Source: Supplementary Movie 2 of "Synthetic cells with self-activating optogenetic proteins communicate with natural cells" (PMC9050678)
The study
The authors build synthetic cells (giant lipid vesicles, not living cells) and test whether light made by Gaussia luciferase (Gluc), which emits blue light when given its substrate coelenterazine, can serve as a signal to light-responsive proteins.

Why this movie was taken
It tests a fusion of Gluc to iLID, a protein known to bind its partner sspB-Nano under blue light. His-tagged Gluc-iLID is attached to nickel lipids in the vesicle membrane; mRFP1-tagged sspB-Nano (25 nM) is in the surrounding solution. Red is taken to be the mRFP1 signal (561 nm excitation; the channel is not labelled in the frames). One vesicle, held on streptavidin-coated glass by a biotinylated lipid, is shown in a single panel. It starts in the dark; coelenterazine is then added in 0.2 nmol doses, one per minute, four in total according to the methods. Labels give the time (0 to 6 min) and the coelenterazine added. Inverted microscope, 60x objective; scale bar 10 µm.

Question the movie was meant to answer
Does the location or amount of RFP-sspB at the synthetic cell change when coelenterazine is added, and if so, when and where?

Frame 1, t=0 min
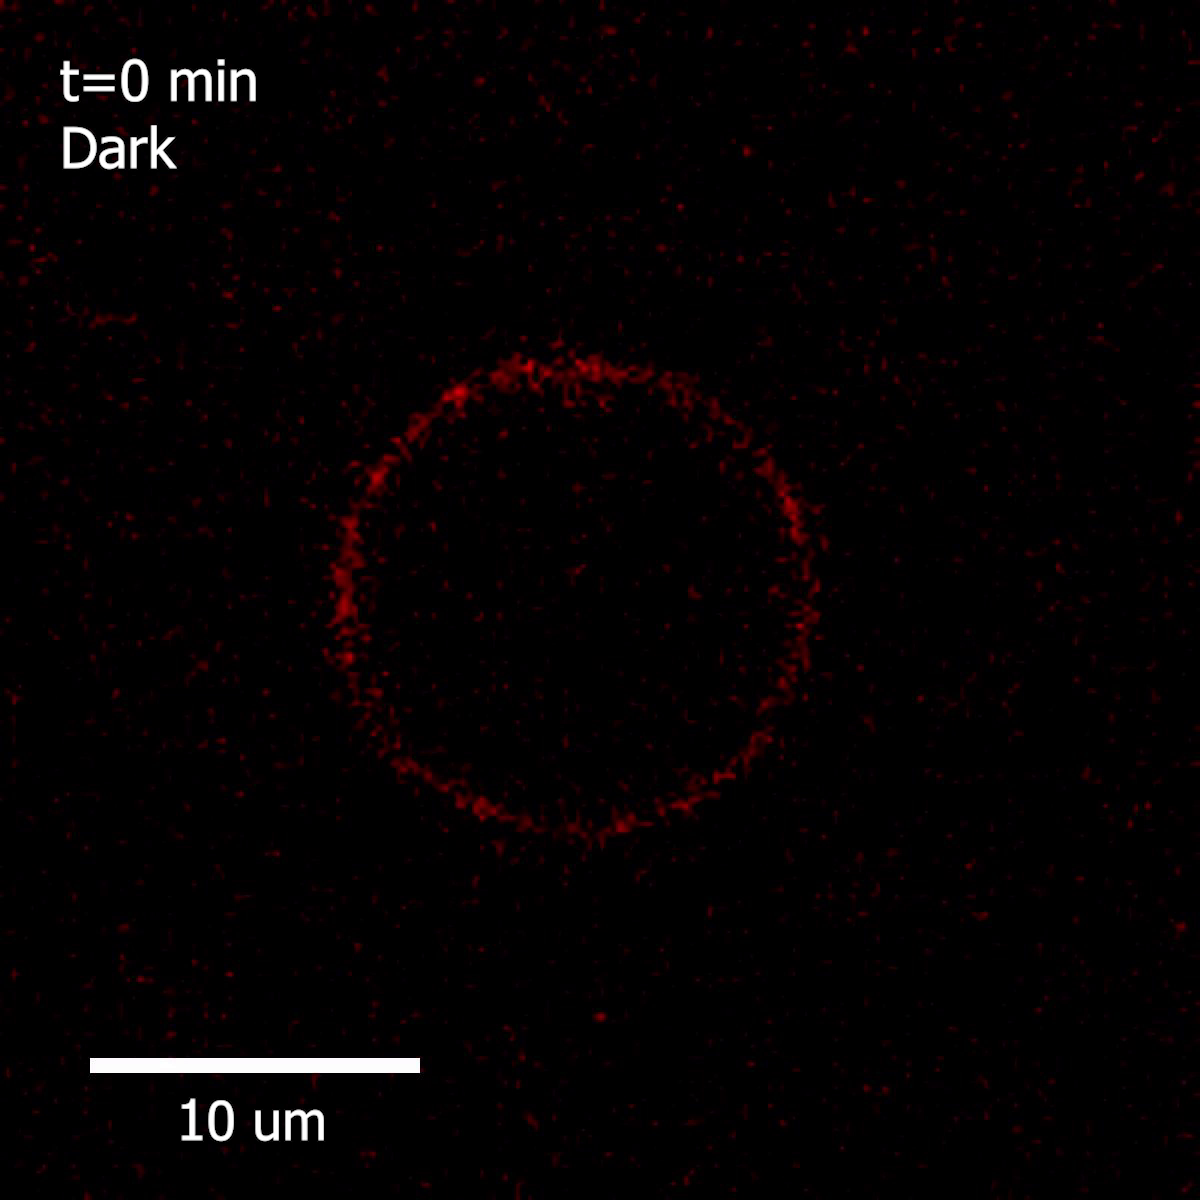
The synthetic cell is a lipid vesicle about 14 µm across, with no metabolism or gene expression, so any response must come from a few purified proteins. Gluc-iLID is anchored by its His-tag to nickel lipids, while mRFP1-sspB-Nano is supplied in the surrounding solution. In iLID, a LOV2 domain holds an sspB-binding peptide (SsrA) against its core in the dark. Blue light drives a flavin-cysteine bond that loosens the helix and exposes the peptide; in other work this tightens sspB-Nano binding from 4.7 to 0.13 µM, though only about fourfold for iLID on a supported bilayer [PMC12378535]. Here the light should come from within the fusion itself: Gluc oxidises coelenterazine and may excite the neighbouring flavin, by energy transfer or emitted photons. The experiment asks whether that recruits sspB to the membrane.

Before any substrate, the membrane already carries some sspB: mRFP1 forms a faint, patchy but complete ring, while the lumen and the outside solution are both near noise. This baseline probably reflects weak dark-state binding to densely packed iLID; other vesicles also bound some sspB in the dark, but only when they carried iLID [PMC11935020]. Stray-light activation or non-specific adsorption to the lipids could also contribute; 561 nm excitation should barely excite the flavin. The fine patches are probably photon noise rather than protein domains, but one half of the ring is about 1.5 times brighter than the other, which could be uneven imaging or uneven protein. Recruitment must therefore appear as a gain over this ring.

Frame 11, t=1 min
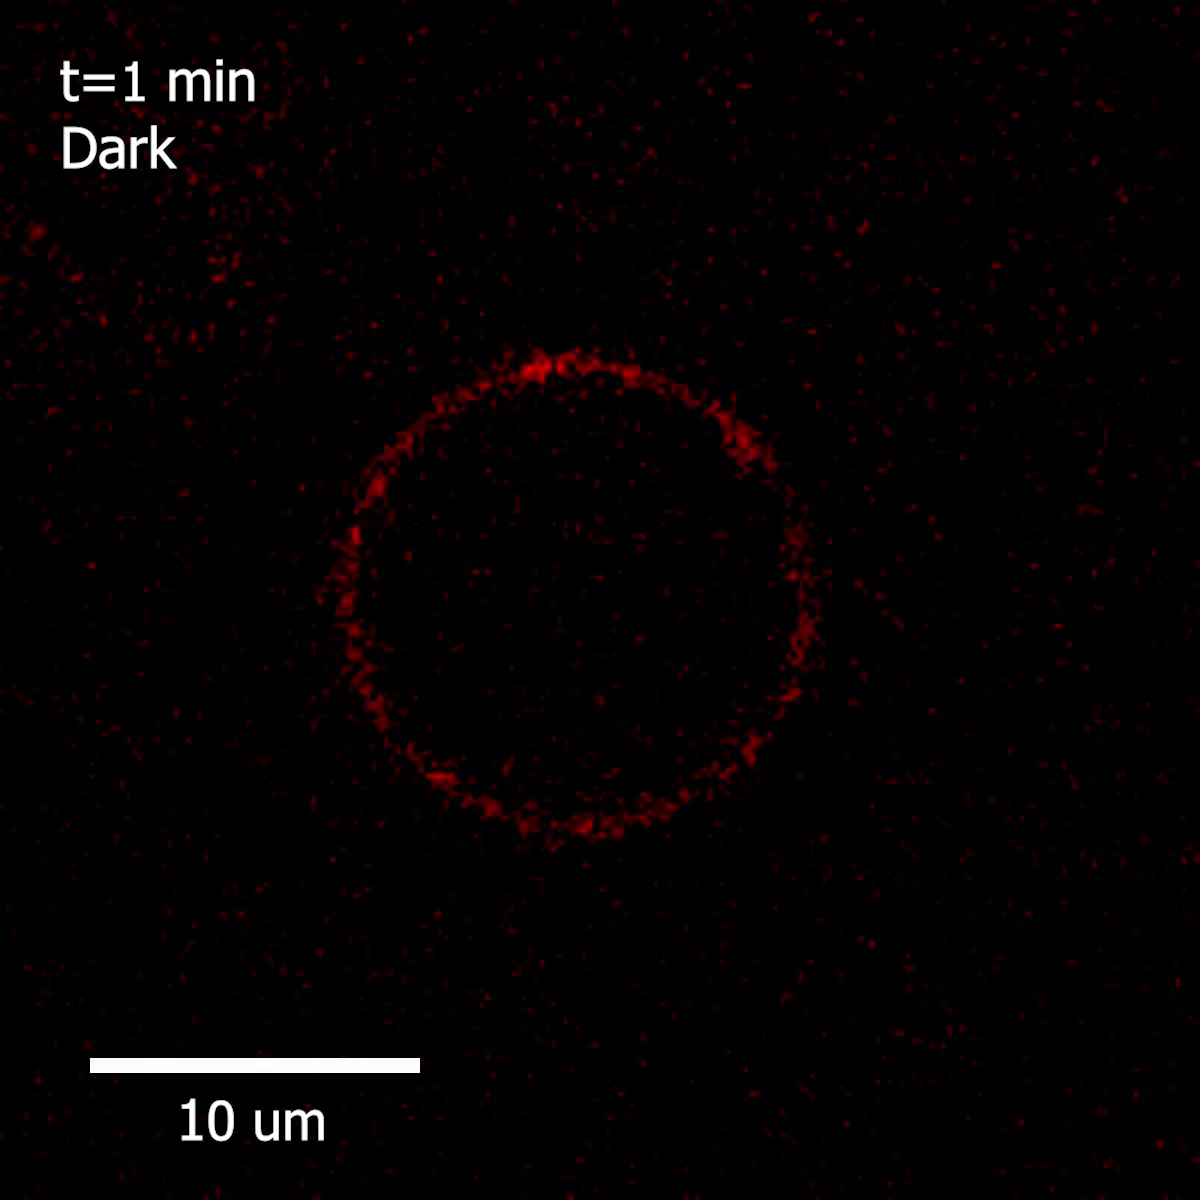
The membrane still holds about the same small amount of sspB after a further minute in the dark, with no substrate to drive Gluc. The mRFP1 ring is as faint as before, to within a few per cent, and the lumen and surrounding solution remain near noise, so binding and release are probably close to balance rather than sspB still accumulating.

This steadiness only partly narrows the baseline's cause. In other work the lit iLID-Nano pair reverts in the dark with a half-time of about 20 s, but Nano on iLID-coated vesicles was reported only to leave within 10 min [PMC10793642], and elsewhere sspB took tens of minutes to leave a membrane after luciferase substrate was added [PMC11935020]. A slowly fading remnant of earlier stray light is therefore not ruled out, alongside weak dark-state binding, non-specific adsorption or continuous light leakage. The finest bright patches have moved, as noise would, but the same broad side of the ring is still brighter. Lipid-anchored proteins in a fluid bilayer should mix around a vesicle this size within minutes, so this lasting bias is probably optical rather than a protein domain. The frame-to-frame flicker sets the threshold that any coelenterazine response must exceed.

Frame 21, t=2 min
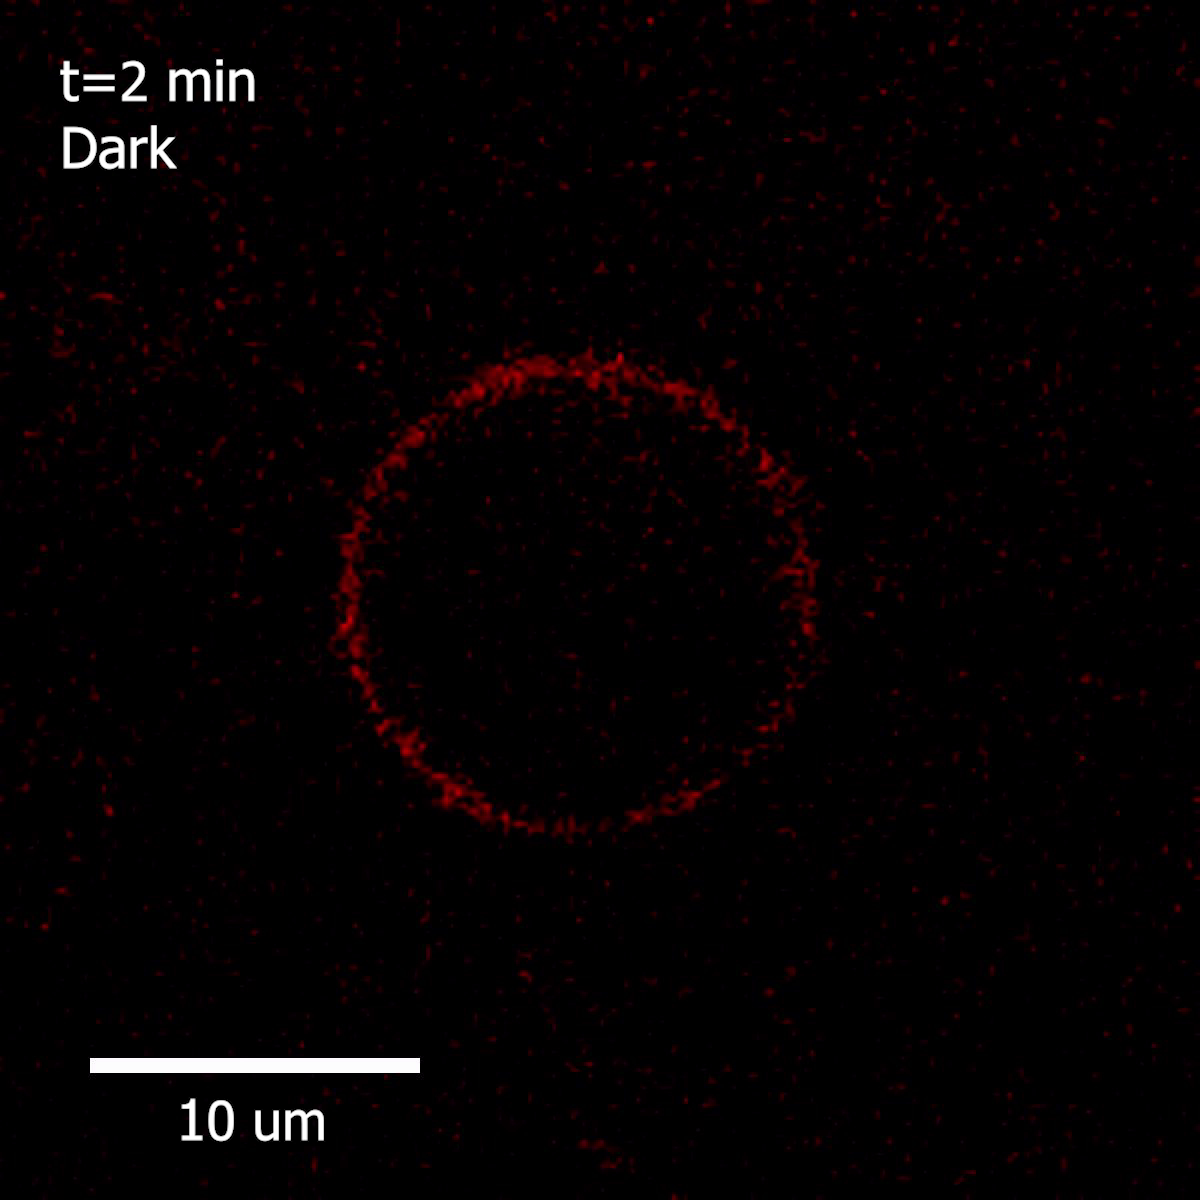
The membrane's sspB load has not visibly changed after a second minute without substrate, so binding and release still look balanced. The mRFP1 ring stays faint and nearly complete, all within about a tenth of its starting signal, and the lumen and surrounding solution remain near noise. Its thinnest stretch lies on the side that has been dimmer since the start, so it probably combines that standing bias with flicker rather than marking a local loss of protein.

Three matching dark frames show that neither waiting nor repeated 561 nm imaging makes sspB build up on the membrane, and that bleaching is not noticeably eroding the signal. They cannot separate weak dark-state binding from non-specific adsorption or a constant light leak, since each could hold a steady level. The near-dark lumen does not by itself prove that the bilayer excludes sspB, because 25 nM protein is barely detectable outside too. With this flat baseline, a sustained rise around the whole ring after coelenterazine would be hard to attribute to slow drift.

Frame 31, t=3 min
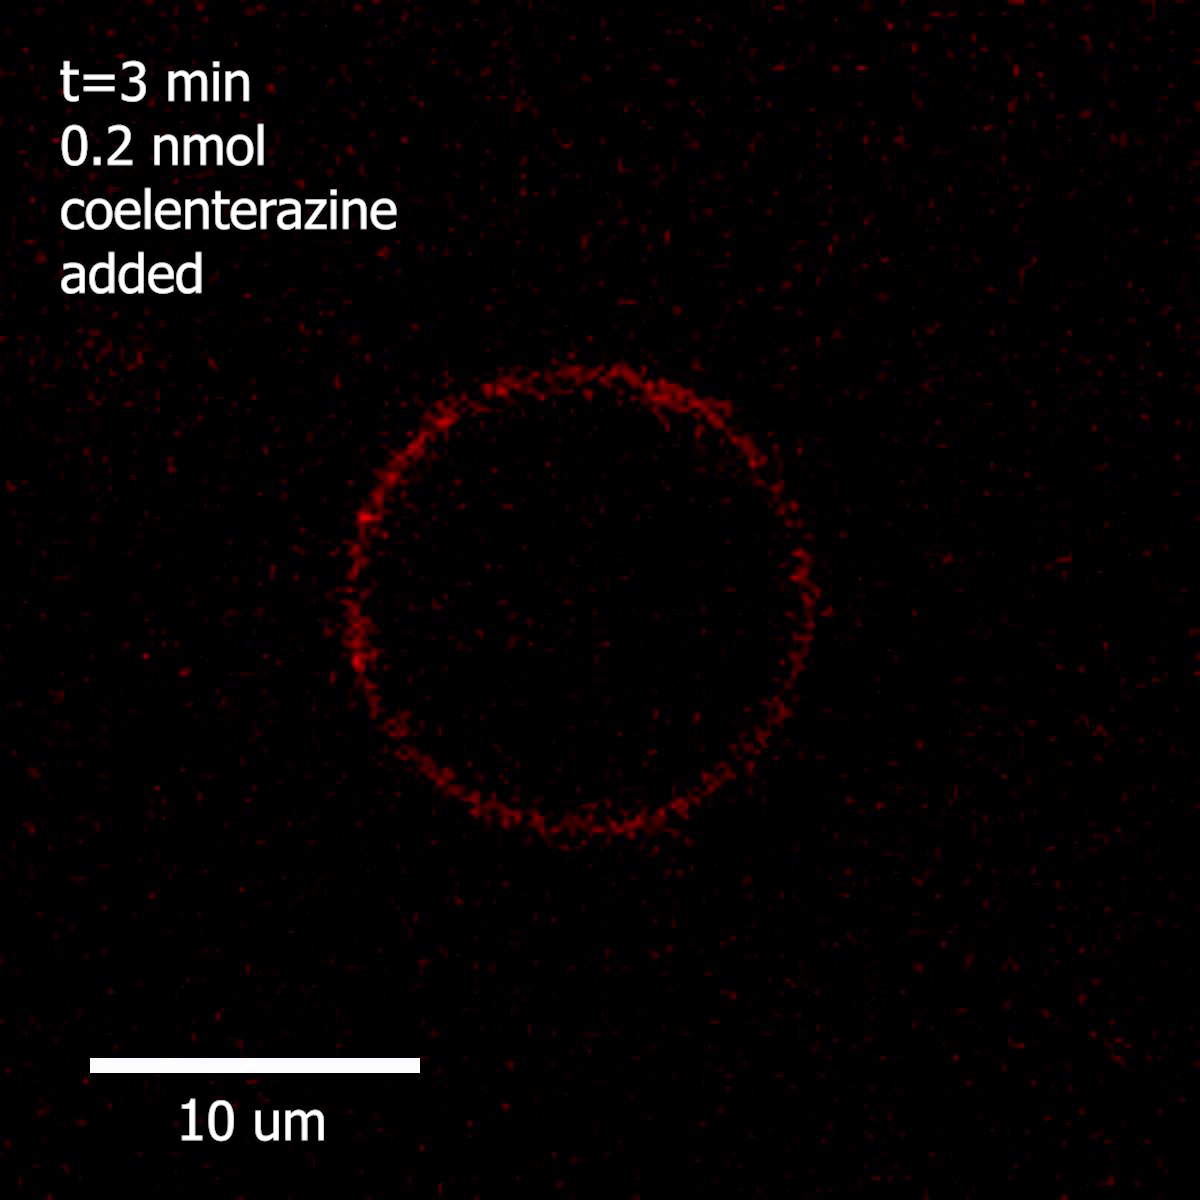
The membrane has not visibly gained sspB with the first 0.2 nmol of coelenterazine: the mRFP1 ring matches its level in the dark, and the lumen and surrounding solution remain near noise. The thin stretch has partly filled in while some brighter parts have dimmed, which fits flicker rather than local recruitment; the same side of the ring remains the dimmer one. The vesicle stays intact and in place, so adding substrate has not noticeably disturbed it or stripped its bound protein.

This does not show that Gluc is silent, because its blue light is not recorded here. In the paper's companion movie of Gluc-iLID vesicles, the membranes light up and peak within seconds of their first glow, then fall to roughly a quarter within about 10 s. So this frame may precede mixing, or follow a flash too weak or brief to outpace dark relaxation. Gluc's light output also rises steeply with substrate, with a Hill slope of 2.9 in other work [PMC3387026], so a small dose could be disproportionately dim. Diffusion of sspB to a vesicle this size should take seconds, so its supply is probably not the main delay. Even lit iLID would be only partly occupied at 25 nM sspB, which could hide a small response.

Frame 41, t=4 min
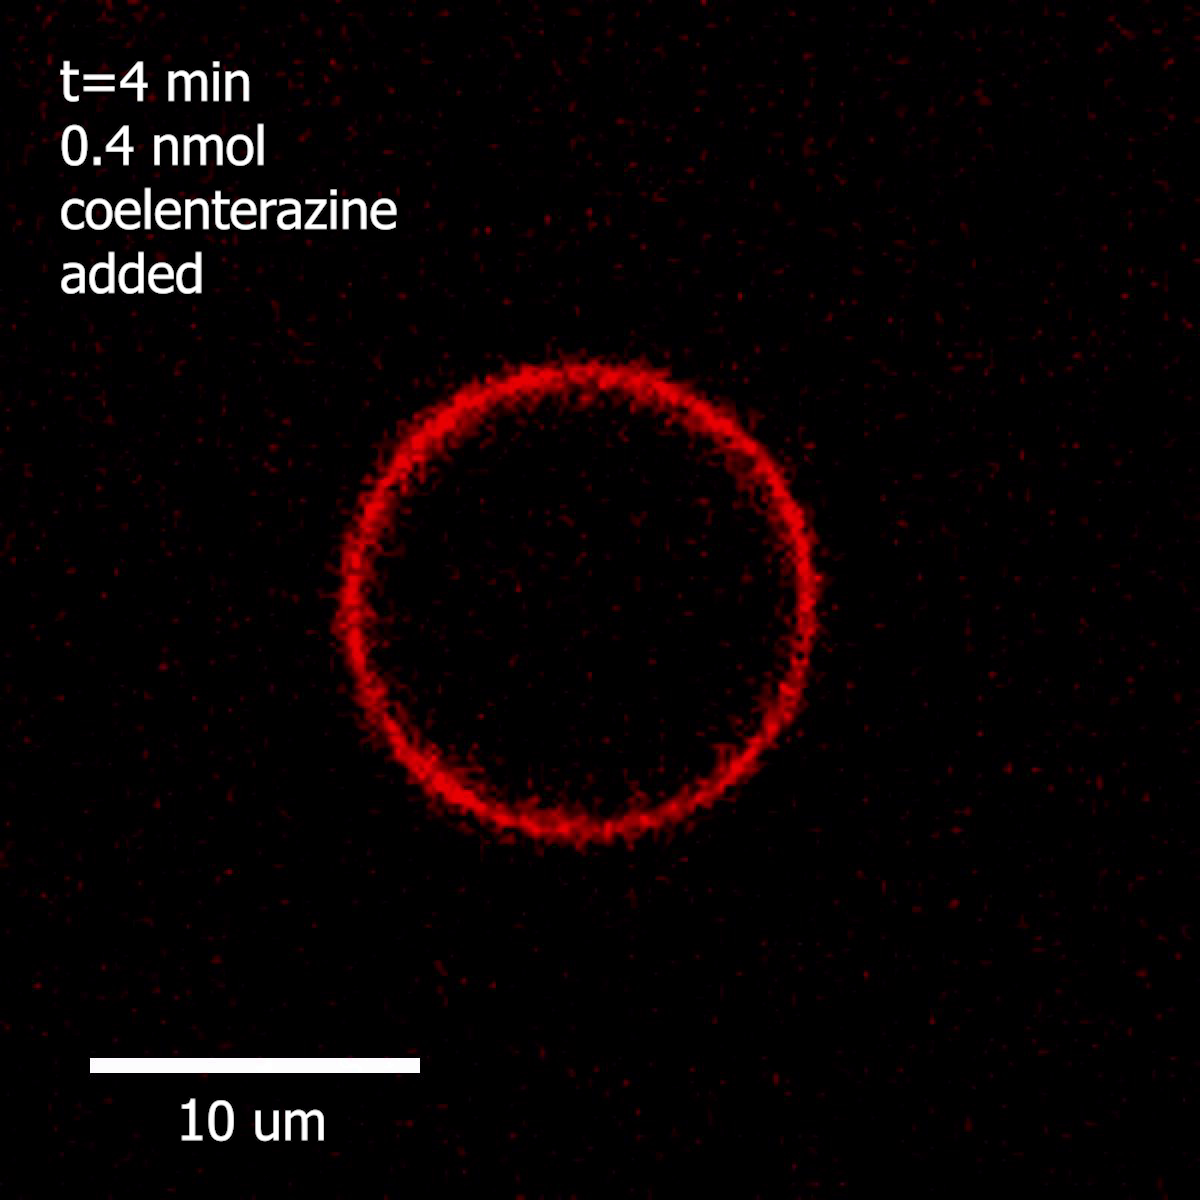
The membrane has now recruited sspB: between 3 and 4 min, with 0.4 nmol coelenterazine added in total, the displayed mRFP1 ring rises about four- to fivefold, from faint and patchy to bright and nearly continuous, far beyond the earlier flicker of about a tenth. This fits Gluc's reaction switching on its fused iLID, so that exposed peptides capture sspB faster than it is released. The gain runs around the whole circumference, as expected if substrate and sspB reach the anchored fusion from all sides. The lumen stays near noise, so the protein accumulates at the membrane rather than filling the vesicle.

The vesicle's diameter is unchanged, so a focus shift is an unlikely cause. Blue luminescence leaking into the mRFP1 channel is less likely than recruitment, but this movie has no control excluding it. The response could be a delayed effect of the first dose or need both; Gluc's reported cooperativity toward coelenterazine [PMC3387026] might sharpen such a threshold.

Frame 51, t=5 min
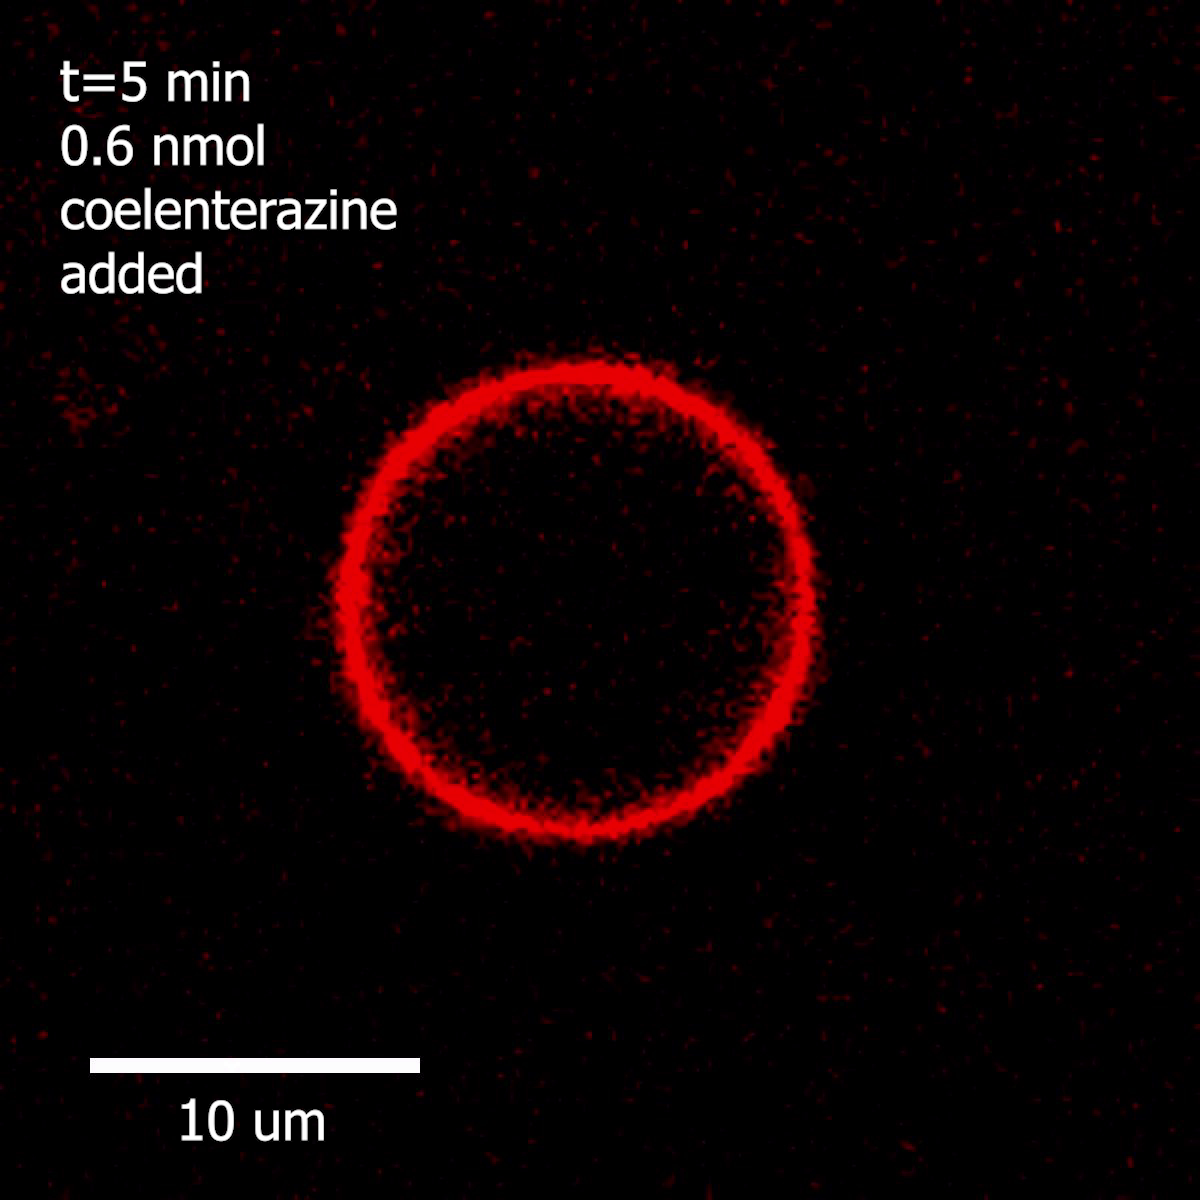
The membrane keeps gaining sspB through the third dose (0.6 nmol in total): the mRFP1 ring becomes brighter, broader and continuous, with the thinner stretches filled in. Recruitment had therefore not levelled off at 4 min. Because the lit iLID-Nano pair reverts with a half-time of about 20 s in other work [PMC10793642], and Gluc's light on vesicles in the companion movie falls to roughly a quarter within about 10 s, a further rise suggests that Gluc is still activating its fused iLID, probably on fresh substrate, and that capture still outpaces release. Dose and time rise together here, so this could be a graded response to coelenterazine or slow filling of sites already exposed.

The ring's crest is saturated on the display, so its own fold gain cannot be read, but its dimmer, unsaturated edges about double from 4 to 5 min. That puts the membrane signal very roughly tenfold above the dark ring, if the edges scale with it. The extra width is probably spread signal from a bright, curved membrane rather than a thicker protein layer. The haze just inside it fits the same cause; the central lumen remains near noise, giving no sign that sspB is entering. The vesicle keeps its size and round shape, so it tolerates the added protein.

